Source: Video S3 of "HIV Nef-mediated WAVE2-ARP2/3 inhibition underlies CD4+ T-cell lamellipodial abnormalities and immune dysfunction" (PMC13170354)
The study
The authors activate and expand primary human CD4+ T cells from healthy donors, infect them with HIV-1, and use time-lapse imaging and electron microscopy to examine cell shape, movement and the actin cytoskeleton.

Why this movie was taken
It is part of the basic description of cell shapes in infected cultures. The opening card reads "Primary human HIV-1 infected CD4+ T cells" and gives the authors' name for one shape category, "Rhino". The time-lapse is grey-scale transmitted light (brightfield) in two-dimensional culture, with no chemokine added. The supplement says the movie also includes transmission electron micrographs, which are stills. Original frames were taken 1 s apart and played at 25 per second; title cards, stills and repeated frames mean the file's frame count is not elapsed time. The virus strain, days after infection and scale are not given for this movie. In related work the authors used dyes for nuclei and mitochondria; whether any dyed sequence is included here is unsure. Not every cell in the field is necessarily infected.

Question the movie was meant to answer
What shapes do CD4+ T cells in an HIV-infected culture take, and how do those shapes change over time?

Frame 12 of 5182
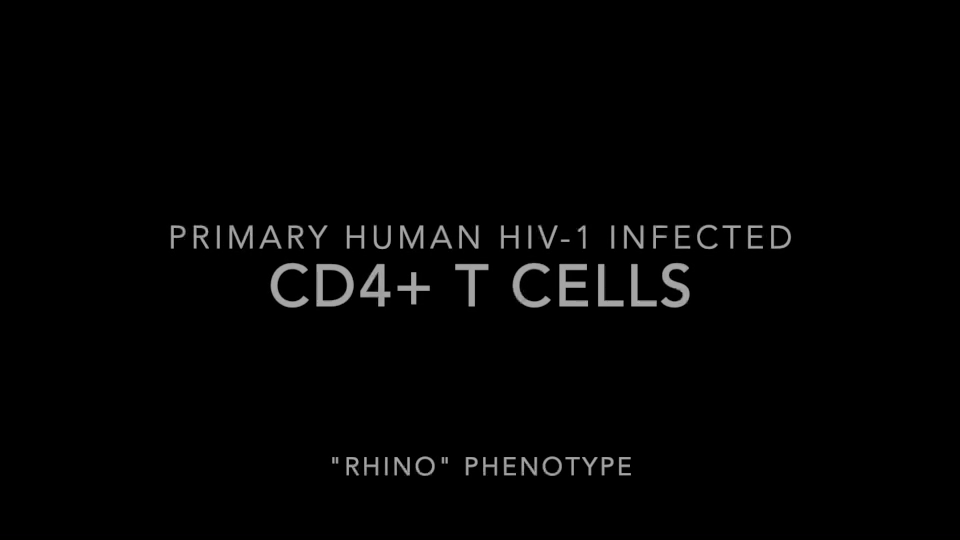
The system is a culture of primary human CD4+ T cells, activated, expanded and then exposed to HIV-1. In a healthy activated T cell, a thin actin cortex under the membrane, tensioned by myosin II, sets the shape. Known work shows that when such a cell polarizes, Arp2/3-branched actin pushes out a leading edge while actomyosin contraction pulls in the rear, which often trails as a uropod. These structures remodel over seconds to minutes, so one image per second should resolve protrusion and retraction.

HIV-1 depends on this same cytoskeleton for entry and cell-to-cell transfer. In other studies, its Nef protein perturbs actin turnover, partly through PAK2 and cofilin, and slows T-cell migration, while Env on an infected cell can bind CD4 on neighbours and lead to adhesion or fusion. Any of these could alter shape, as could activation or cell death, and brightfield alone cannot say which cells are infected.

No cell is visible yet: the card only names the infected culture and a "Rhino" phenotype. The name suggests a horn-like projection, but that is a guess. The test is whether such a shape persists or cycles like an ordinary protrusion, with no added chemokine to direct it.

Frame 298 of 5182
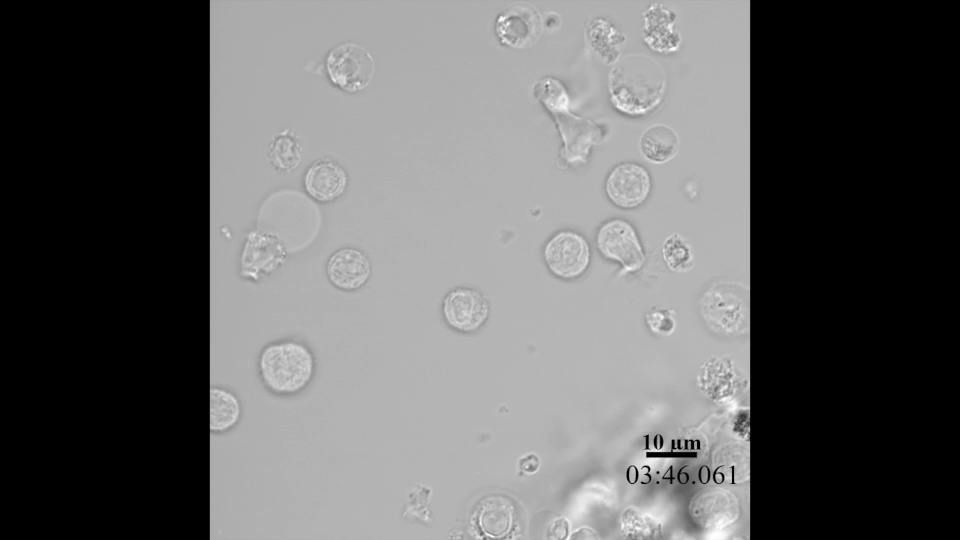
A minority of T cells polarize without added chemokine, and one structure already carries a horn-like process when filming starts. A short limb of about 15 µm, with small rounded blebs at its end, and a slender process of about 35 µm meet at a granular, knobbed bend. The process first bears fine side filaments, then becomes thicker and lobed, and stays attached for nearly two minutes on the movie's clock before much of it leaves focus. The short limb meanwhile spreads into a broad, ragged sheet. Shape therefore changes along the cell without the process being lost, although two cells in contact remain possible.

Beside it, a lobed cell becomes rod-like, then spreads a ragged, ruffled front, and over about three and a half minutes rounds up into a compact body with a short tail. Branched actin at the front and actomyosin contraction behind would fit.

Most cells stay round. They and the debris shift mostly in one shared direction, so they are probably drifting and migration cannot be read from position. Some are shrunken and granular, and others carry a large clear bulge that suggests membrane detached from the cortex and water influx in dying cells. HIV, activation-induced death or handling could cause it.

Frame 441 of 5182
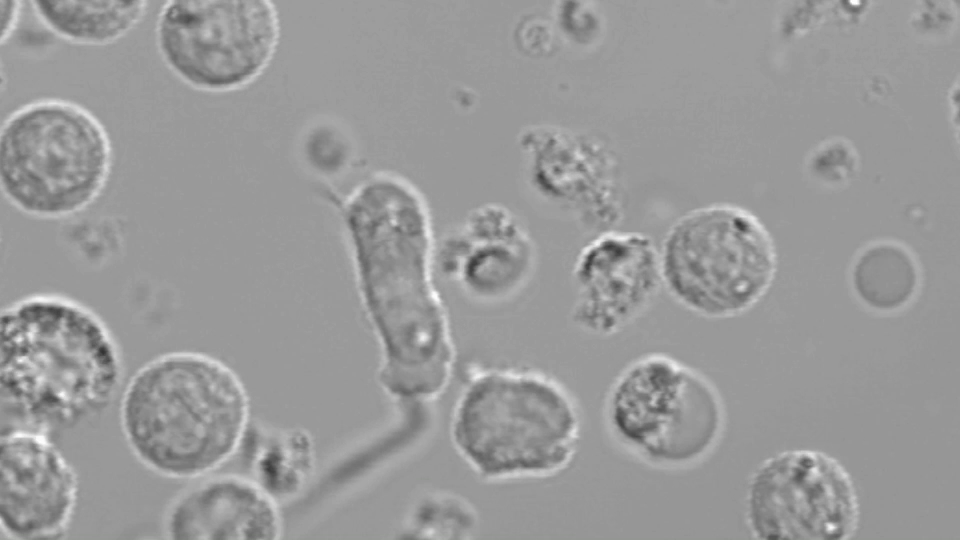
A strongly polarized T cell in a new, closer view keeps a long tail for the whole interval while remodelling its body, so it is a second "Rhino" candidate. Body and tail together span nearly four round-cell diameters, and the tail swings from side to side and partly leaves focus, so it is probably not firmly anchored along its length. The body at first tapers smoothly into the tail; by the end it is a shorter, thicker rod with an abrupt waist at the tail's base. Actomyosin contraction could drive cytoplasm out of the taper, leaving a thin process perhaps stiffened by actin or microtubules. At the opposite end, finer projections extend, reorient and shorten, so persistence and rapid turnover coexist in one cell.

Nearby round cells stay round, and a ballooned cell keeps its clear bulge. Without an infection marker or uninfected control, the tail could be an HIV-altered structure or an exaggerated uropod.

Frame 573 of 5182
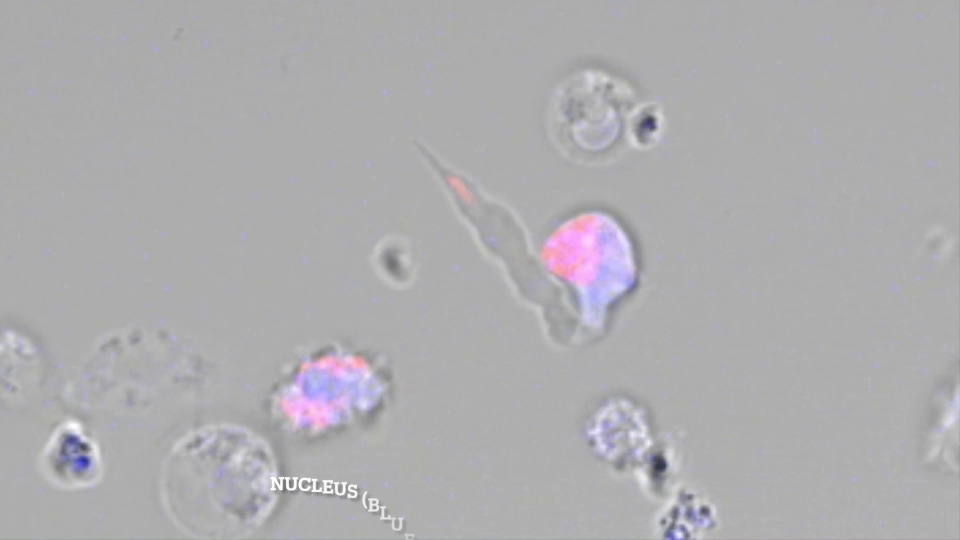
A new field with dyed organelles shows which end of a horn-shaped T cell is which, and the front seems to form the horn. The rounded body holds nearly all the nuclear and mitochondrial signal. Mitochondria fill the side away from the neck and nuclear dye reaches into the neck, where the long, tapering process appears to join and fold back beside the body. In migrating T cells, mitochondria gather at the uropod behind the nucleus, so this order supports the authors' card, which calls the process a lamellipodial extension. That weakens my earlier uropod reading, although the earlier cell was undyed.

The process is mostly free of organelles, as expected if actin drives it, but a small mitochondrial patch near its tip suggests some were carried or trapped there. A less polarized neighbour has mitochondria flanking its nucleus. Small bodies with dense nuclear dye are probably dying cells with condensed chromatin. One view cannot show growth, or exclude two touching cells.

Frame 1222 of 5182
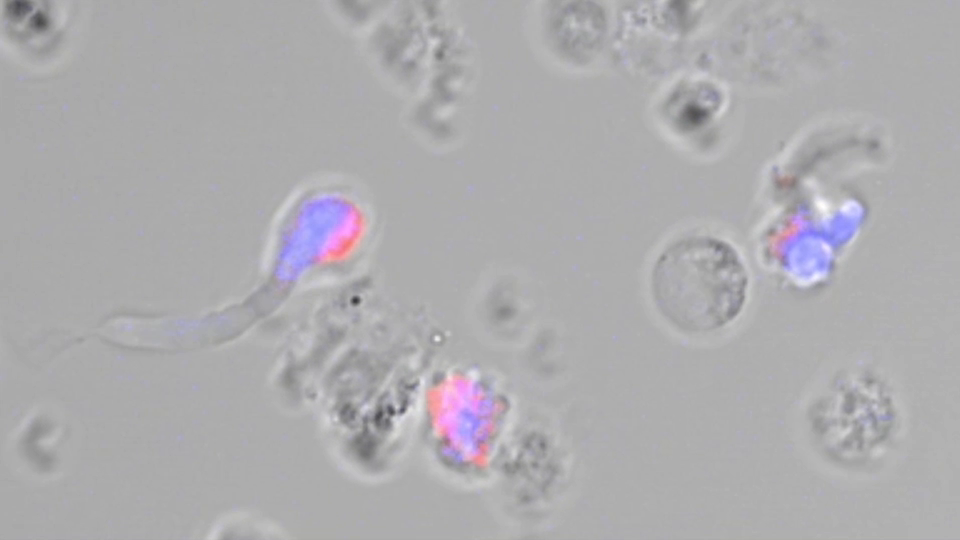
The horn is a durable part of one polarized cell: body and process travel and turn together throughout, which weakens the idea of two touching cells. The process unfolds from beside the body and swings widely while keeping much of its length, so the cell reorients the horn instead of dismantling it. Early lobes give way to a smoother tube ending in a fine filament, probably as cortical actin and myosin tension redistribute.

The nucleus tapers into the neck and mitochondria mostly stay opposite, where the authors' label marks the uropod. Relative to the dead, debris-like cells, which keep their spacing, the horned cell shifts by roughly ten body widths. The less polarized dyed neighbour shifts the same general way by about seven, so flow past stuck-down debris could explain much of the movement, with any active migration a smaller part. Later the cell moves roughly horn-first, but earlier the horn sometimes trails, which also fits passive transport.

A second process-bearing cell or clump contains several rounded nuclear bodies, perhaps a multilobed or fragmenting nucleus, fused cells or merely touching ones.

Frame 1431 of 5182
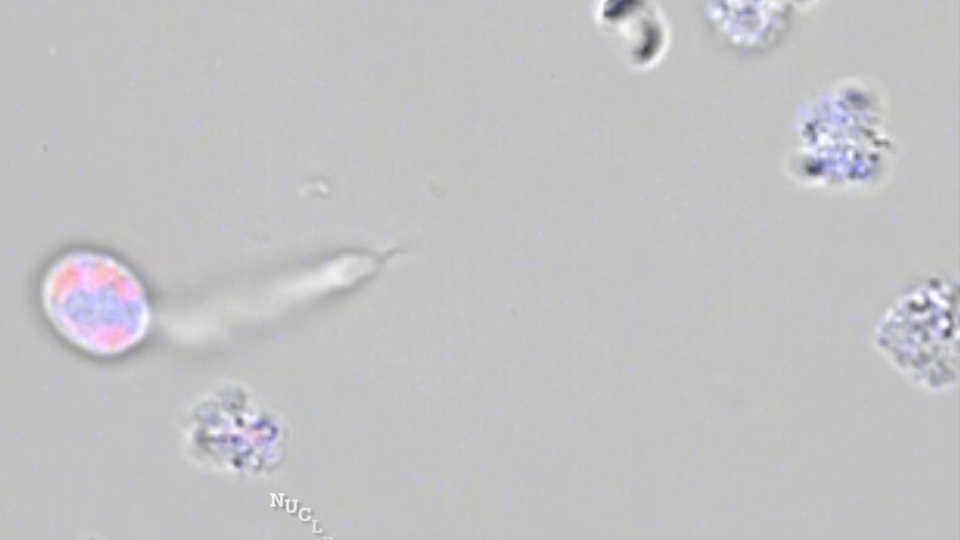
The horn recurs in separate T cells, but the organelle order behind it is not fixed. In the first cell, the nucleus draws out of the neck and rounds up while the horn stays long and becomes a straighter tube. The nucleus therefore need not sit in the neck to hold the horn out; cortical actin could do that, though microtubules remain possible. Mitochondria cap the opposite pole, apart from a small patch near the horn tip.

A second cell, in a new field, has its nucleus beside the neck and most mitochondria at the far end, with a few at the horn's base. It keeps this polarity while the horn's angle and outline change modestly.

The third cell, again in a new field, has a rounded body with mitochondria in patches around the nucleus, yet still bears a long horn with a filamentous tip. Either mitochondrial polarity is separable from the horn, or a tilted view hides it. These are different cells, so they do not form a sequence, and infection remains unmarked.

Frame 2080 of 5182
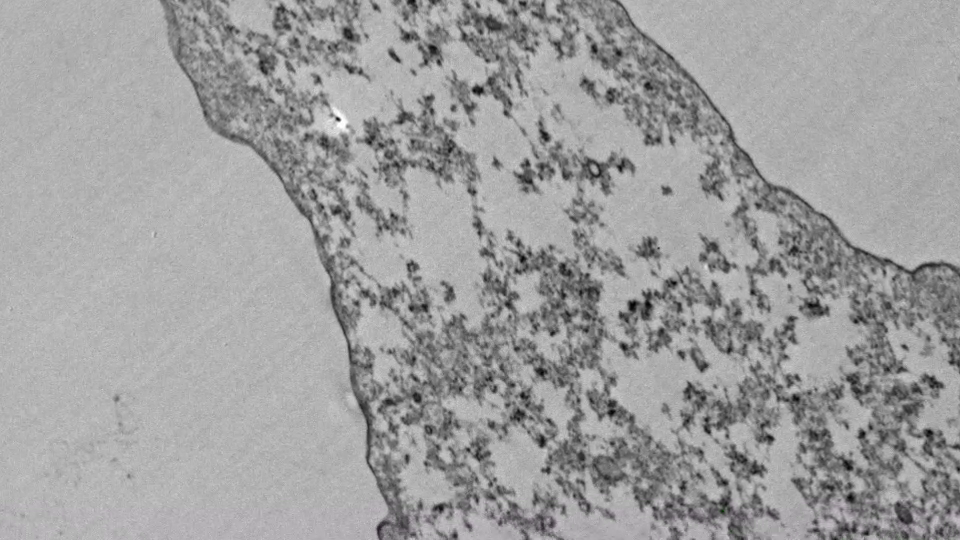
The third horned T cell is now clearly polarized: the nucleus sits at the horn's base with mitochondria opposite, so the earlier patchy mitochondria probably reflected viewing angle. It advances horn-first about four cell diameters while the granular, probably dead neighbours stay put. This argues for a leading front, although flow could still carry a loosely attached cell. Meanwhile the horn changes from a smooth cone to a beaded, then slender, curved tube, as if cytoplasm is being redistributed beneath a contractile cortex.

Electron micrographs of a fixed cell then show how such a process is built. Unbroken cytoplasm links it to the nuclear body, so this one is not two touching cells. An indented nucleus and most mitochondria occupy the body, with a few mitochondria and dense, possibly lysosomal bodies near the neck. The process holds clumped granular material, probably including ribosomes, and a finer submembrane layer consistent with cortical actin. No microtubule bundle is evident, favouring cortical support, but one section could miss it, and the gaps may partly reflect fixation.

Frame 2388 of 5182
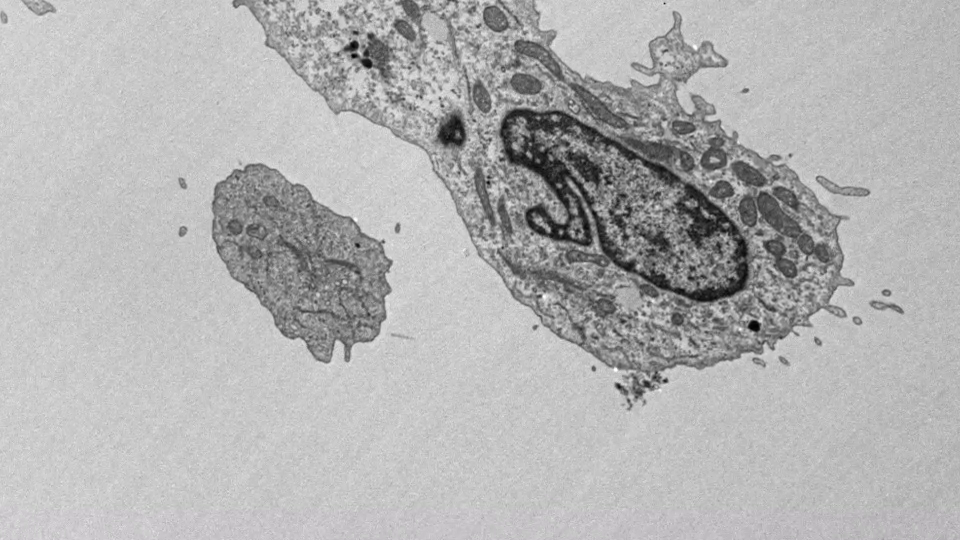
The electron micrographs still show one fixed horned T cell, viewed from process to body, so they reveal organization rather than change over time. The process ends in a few fine filopodium-like extensions, matching the filamentous tips of the live horns. Its sparse interior holds small vesicles. Mitochondria, membrane strands probably belonging to the ER, and dense lysosome-like bodies appear only toward the neck. Behind them, the elongated, deeply cleft nucleus is followed by mitochondria crowded along one flank and at the rear.

The cell body and a separate neighbouring profile have denser cytoplasm, so fixation alone is unlikely to explain the gaps. The process is probably locally fluid-rich. A classic lamellipodium is packed with actin mesh, so this looks more like a tube enclosed by thin cortex, perhaps inflated by rear contraction.

Well-formed mitochondria and uncollapsed chromatin argue against apoptosis. No clear virions are resolved; the small profiles outside are probably cut microvilli, so infection remains unproven.

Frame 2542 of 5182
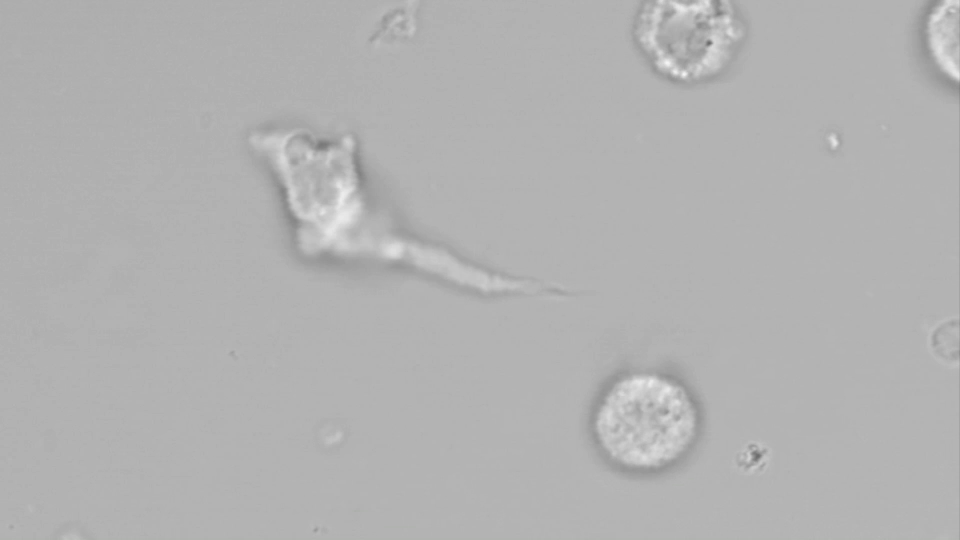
A horn is not always permanent. In a new live field, one T cell draws a long tapering process back into its body in about 80 s on the movie's clock, going from about 31 µm end to end to a pear shape of about 17 µm, with the fastest shortening after the first 45 s. Loss of cortical support and actomyosin contraction could do this, though tilting may exaggerate the shortening. A neighbour with blurred projections probably becomes a second elongated cell, either by extending or by settling into focus.

In a closer field, another cell keeps its horn. The process arcs, kinks sharply and straightens with little loss of length, so it is flexible, while the body changes from smoothly rounded to angular, with small projections opposite the horn.

This cell moves sideways to its horn, in nearly the same direction as freely floating round cells, while a granular cell stays put, probably stuck down. Flow therefore probably carries it, and stationary dead cells are weak evidence for horn-first migration.

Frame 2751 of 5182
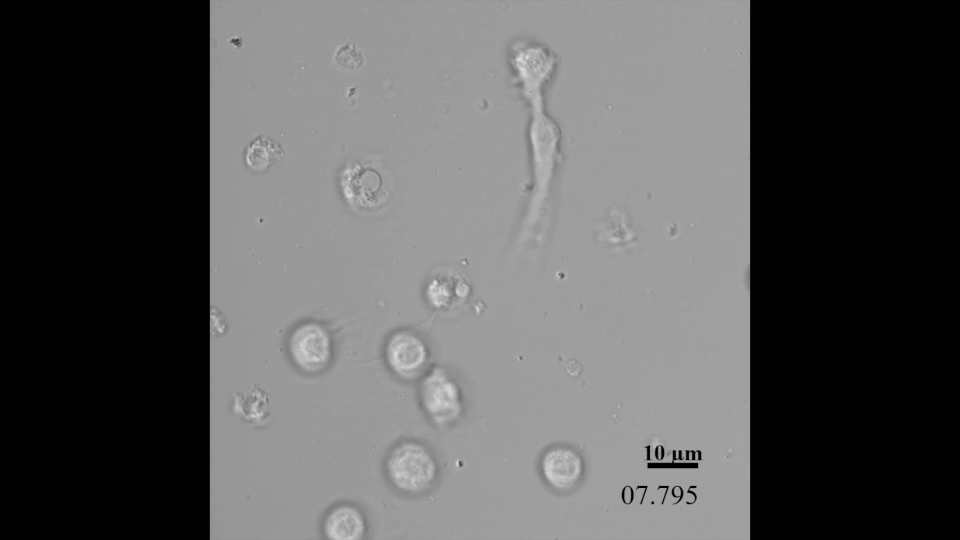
The horn behaves like a flexible, partly fluid-filled tube. In one T cell, body and horn together keep a span of about five round-cell diameters, while the widest part of the horn shifts first toward the tip and later back toward the neck, leaving a slender far end. Local cortical contraction probably squeezes cytoplasm along it, which fits the sparse interior in the micrographs; twisting or focus could add to the effect. The body also turns from a smooth oval to a lumpy outline. The tip stays beside a round cell that does not respond, so contact or viral transfer cannot be inferred.

An oval neighbour with small projections lengthens into a rod, so polarization arises during imaging.

In other fields, a small rounded body carries one broad, translucent process and a second kinked one, either a two-horned cell or overlapping cells. Another cell reaches roughly 40 µm against round neighbours of 8–10 µm, with a narrow waist and a second swelling; without nuclear dye, which swelling holds the nucleus is unclear.

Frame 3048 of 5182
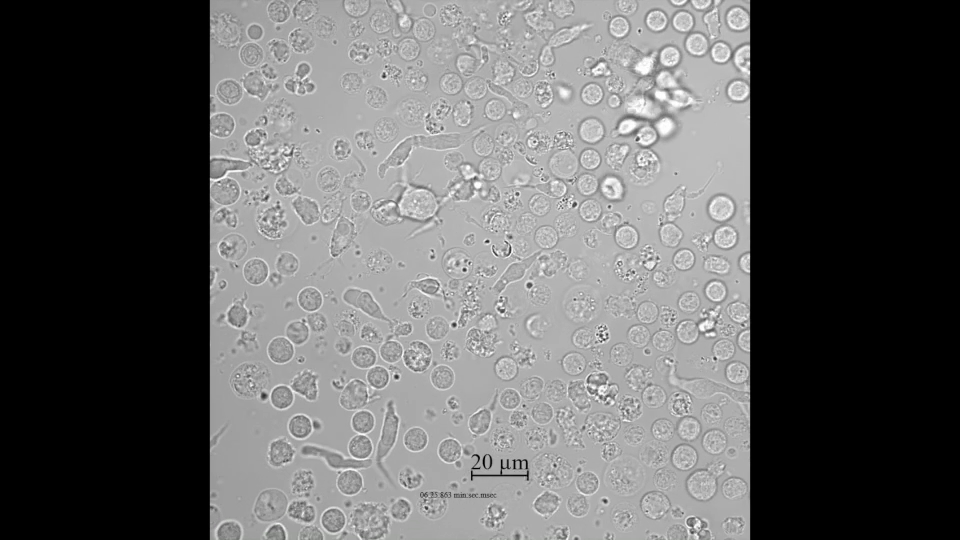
Elongation occurs in many T cells of this culture, but remains a minority state. In a crowded new field, followed for about six and a half minutes on its clock, rods and tapered cells lie among round cells of about 9 µm and granular, dying ones. Many are 25–30 µm long, but one two-part structure reaches about 45 µm; it is nearly straight at five minutes and bent almost at a right angle half a minute later, so long forms can fold at a hinge. Axes point in many directions, so shared flow probably does not stretch the cells, although it still carries them. A kinked cell with a knobbed end opens into a straighter rod while its debris-like neighbour barely moves, which points to cortical remodelling.

A compact cluster with petal-like elongated members rearranges into a looser stack without dispersing. Activated T cells commonly adhere through LFA-1 and ICAM-1; Env–CD4 binding is another possibility. A cell about 14 µm wide gains projections and may be a blast or a small syncytium; nuclei cannot be counted here.

Earlier, the roughly 40 µm cell kept its waist and second swelling for more than a minute while its horn curved. From about 1 min 40 s the waist closed and small ruffles appeared beside it, so contents can rejoin while the horn persists.

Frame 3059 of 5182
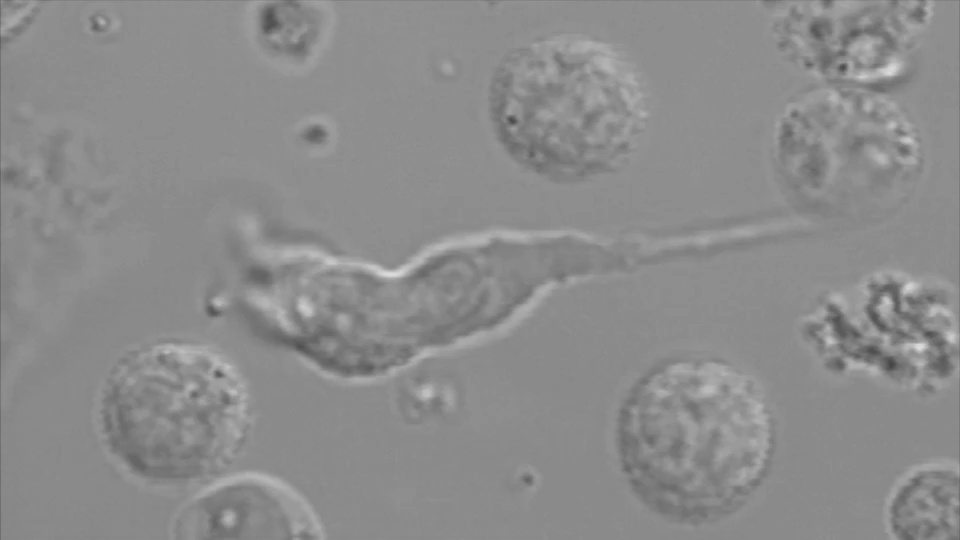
The movie moves to a closer view of a different, highly polarized T cell, so this shows organization rather than change. Body and process span nearly four round-cell diameters. An oval outline beyond the body's bend is probably the nucleus, lying toward the neck. Granules and vesicles gather on its far side, and the taper ahead looks almost organelle-free. That order matches the dyed horned cells, though without dye it is inference.

The taper narrows abruptly into a straight, slender process, unlike the broad tubes seen earlier. Cytoplasm may have been squeezed back from it, or it may be a tether drawn out under tension. The opposite end carries blurred folds, probably actin-rich ruffles above the focal plane, so a reversed polarity with a trailing tail remains possible.

The process reaches the edge of a round neighbour with cleared, displaced contents, probably a dying cell. In other studies, thin T-cell bridges can transfer HIV, but here the process may simply pass above or below it.

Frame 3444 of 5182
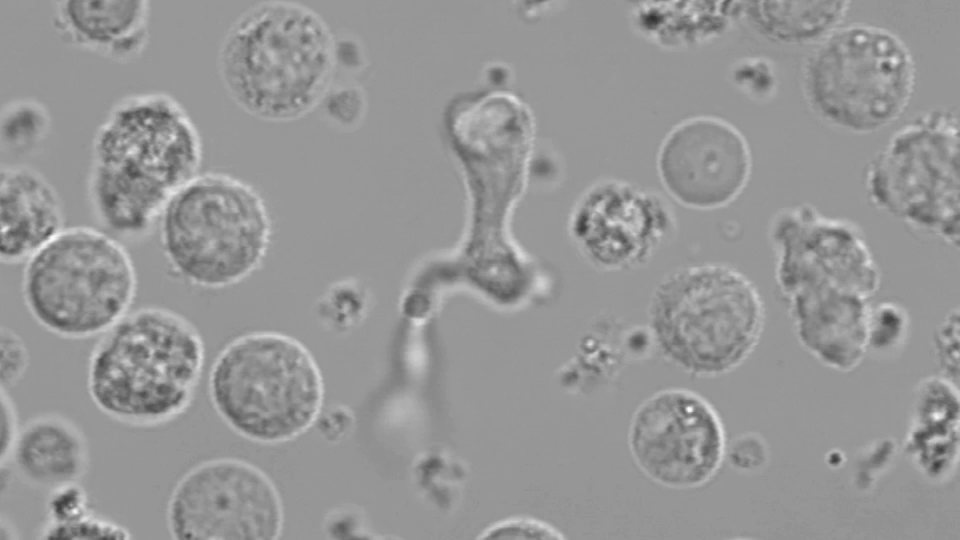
The T cell can hold processes at both ends at once. In the cell described last, the folded end opposite the long process shows a long thin thread, flattens into an angular sheet, and then draws into a tapering extension with a compact tip, passing in and out of focus. Local actin assembly and cortical narrowing could shape it, but part of this second process may already have existed outside the focal plane. One horn therefore does not exclude another. The original process swings away from the round neighbour without pulling it along, which weakens my tether and bridge suggestions.

In a second field, a round-bodied cell's horn pivots off a large clump and keeps most of its length while the body elongates. Rotation of the whole cell, by flow or its own activity, could explain this.

A third cell has a bulb, a waist and a second swelling where its process bends. The waist lengthens and the process folds partly out of focus. Clear blebs repeatedly swell and disappear at the bulb's free end, suggesting that membrane locally detaches from a contractile cortex and is then recaptured. The bulb pole is thus dynamic while the horn persists. Nearby round cells stay round.

